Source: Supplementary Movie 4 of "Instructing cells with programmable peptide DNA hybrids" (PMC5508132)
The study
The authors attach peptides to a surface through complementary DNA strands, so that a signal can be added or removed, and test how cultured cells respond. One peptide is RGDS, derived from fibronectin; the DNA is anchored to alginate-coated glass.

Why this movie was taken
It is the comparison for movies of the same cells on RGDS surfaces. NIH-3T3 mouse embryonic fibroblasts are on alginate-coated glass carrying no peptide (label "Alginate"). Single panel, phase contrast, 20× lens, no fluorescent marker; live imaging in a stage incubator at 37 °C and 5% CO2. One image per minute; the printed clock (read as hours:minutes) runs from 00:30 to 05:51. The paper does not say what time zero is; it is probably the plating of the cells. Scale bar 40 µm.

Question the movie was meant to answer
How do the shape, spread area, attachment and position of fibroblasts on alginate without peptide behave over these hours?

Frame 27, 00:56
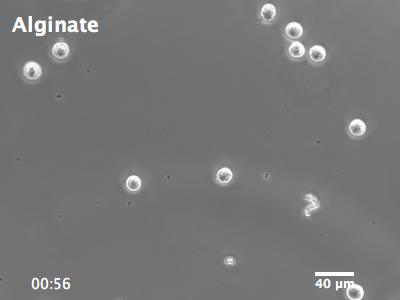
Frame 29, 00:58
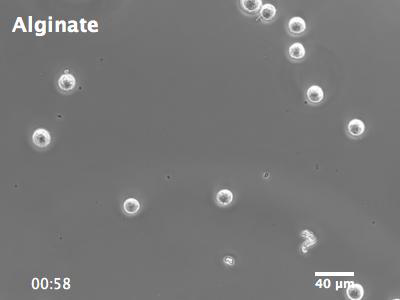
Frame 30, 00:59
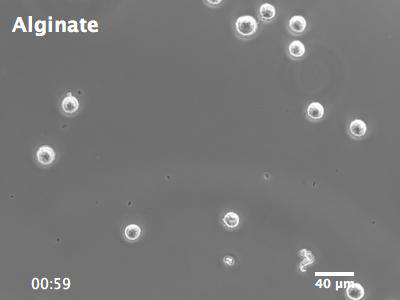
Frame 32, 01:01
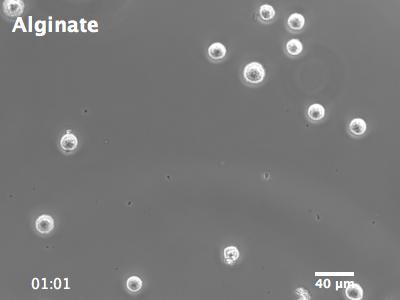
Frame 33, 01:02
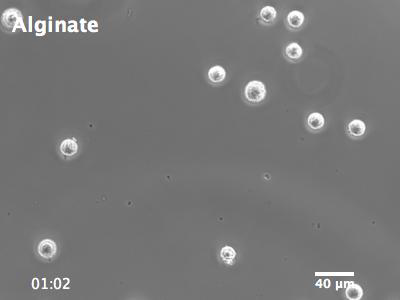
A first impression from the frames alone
Time spent resting in one place does not predict which cell spreads first. Seen: the first cell to spread (pointed by 01:14, thin by about 01:30) was a late arrival. It is absent from its place at 00:48 and present there at 00:56. The cell directly below it had been held within a few micrometres since 00:30 but stayed round until after 02:01. The isolated cell at right stopped at about 01:14 and waited until about 03:12, while the cell below it, in place since 00:30, sent out processes at 01:41. Waiting times in place thus run from roughly 20-25 min to about 2 h, without matching residence order. Inference: this weakens the explanation in my notes that protein slowly builds up beneath a resting cell. The variable may instead lie in the cell (integrin recovery after trypsin, cell-cycle stage, matrix already carried on its surface) or in scattered surface patches. The first spreader may have rested elsewhere before entering the field.

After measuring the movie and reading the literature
Resting time hardly sets spreading order here
Among 11 fibroblasts on a non-adhesive alginate coating, those that settled first were not clearly the first to flatten: one newcomer began after about 20 minutes while the neighbour it had bumped into waited at least 99, although so few cells cannot rule out a weak effect of resting time.

The reader asked whether fibroblasts that sit longest on bare alginate flatten first. Said first: the cause was not testable here. Phase contrast shows neither integrins, cell cycle, carried matrix nor coating patches, and no second alginate movie shows cells arriving.

What is seen holds up. The first cell to flatten is a newcomer. It is absent at 00:48, enters from the top edge at 00:49 and touches an older resident by 00:53. It is pointed at 01:12. The resident, there since the movie began, waits until about 02:09. The isolated cell at right stops at 01:14 and waits until about 03:20, slightly later than stated. The cell below it, fixed since 00:31-00:32 after slipping 20 pixels, extends processes at 01:40.

I extended this to all 11 cells that remain. Waits run from 20 to 167 min. In 28 pairs of an early and a late arrival, the late one spreads first in 14 (8 of 21 without a cell that rode on another). Rho is 0.14 (p 0.68). Against this reading, rho rises to 0.35 without the riding cell and to 0.52 among the seven cells whose arrival was seen; neither is significant, but both are positive. A nearly fixed wait (noise of 20 min or less) is rejected; noise of 30-45 min is not. Residence is therefore not a tight clock, and may be a weak one.

One cell drifted until about 01:48 and was pointed by 02:02, so about a quarter of an hour at its final site was enough. Another shifted off its first site before extending.

On RGDS, 13 cells in place from the start begin anywhere between about 00:36 and 03:00-03:38. Wide timing thus occurs where ligand is present throughout, although that is a different surface. Inference: much of the scatter lies in the cells or in chance. A shared clock may also act: seven of 11 alginate onsets fall between 01:40 and 02:09, four do not. Patchy coating remains possible.

The source paper, in Fig. 1, Supplementary Fig. 4 and the text read, gives means of number and area, not single-cell timing. The images of Supplementary Fig. 5 and Fig. 2 were not opened. Asynchronous spreading in fibroblast populations is already in print (PMC6310885). What is left is a small added case: arrival order compared with onset order in 11 cells on alginate. The reader's doubt about local build-up as the sole explanation is partly supported; the proposed causes remain untested.

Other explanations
1. Protein build-up beneath each resting cell with a nearly fixed wait: about 0.05. For: fibronectin fibrils on alginate at 24 h in the paper; positive rho in all subsets. Against: A 20 min and B at least 99 min; cell I 12-15 min at its final site; noise of 20 min or less rejected. A build-up whose rate differs much between cells (noise 30 min or more) is not excluded and cannot be told from the best explanation here.
2. Field-wide clock (time since plating, protein adsorbing everywhere, end of drift): about 0.2 as main driver. For: 7 of 11 onsets at 01:40-02:09; fast-moving steps disappear after about f90-100. Against: 4 of 11 lie outside (A 01:12, J 02:32, C 03:17, E 03:20), and the SD of onset clock (40 min) is hardly below that of the wait (42 min).
3. Patchy coating: about 0.1. Against: 13 RGDS cells scatter as widely. Not testable; neighbouring sites differing, as for A and B, fits it as well as it fits cell differences.
4. Contact with another cell: about 0.03. For: A touched B, H touched G before spreading. Against: their partners B (at least 99 min) and G (54 min) waited longer after or despite contact; D and E spread with no contact seen.
5. Tracking error or drift: about 0.02; A and B followed frame by frame.

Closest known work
Nearest opened: PMC6310885 (passages), Dynamic microtubules drive fibroblast spreading, 2018: 'the spreading process occurs asynchronously at the population level'; cites early work on large heterogeneity and aligns cells at onset by virtual synchronisation. Same: cells of a fibroblast population start at different times. What is left as new: the comparison of arrival order with onset order in 11 cells on bare alginate; the passages read do not test this.
PMC2581916 (not opened, abstract): initial contact phase before fast spreading; differs, it concerns edge movement.
PMC5508132 (source, opened): mean number and area; no onset timing.
Eight searches gave no paper relating residence time to onset on alginate; the search covers titles and abstracts only.

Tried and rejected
Automated onset from halo pixels: contaminated by neighbours. Greedy linking: swapped identities near f20-33, replaced by eye. Frame-to-frame registration for drift gave shifts up to about 2 px while cells were moving and near zero later; too small to affect timing. Cell size as predictor: A and H could not be segmented from neighbours, so untested. Contact as trigger: partners B and G waited. Movies 2 and 5 as repeats: cells already spread at the start.

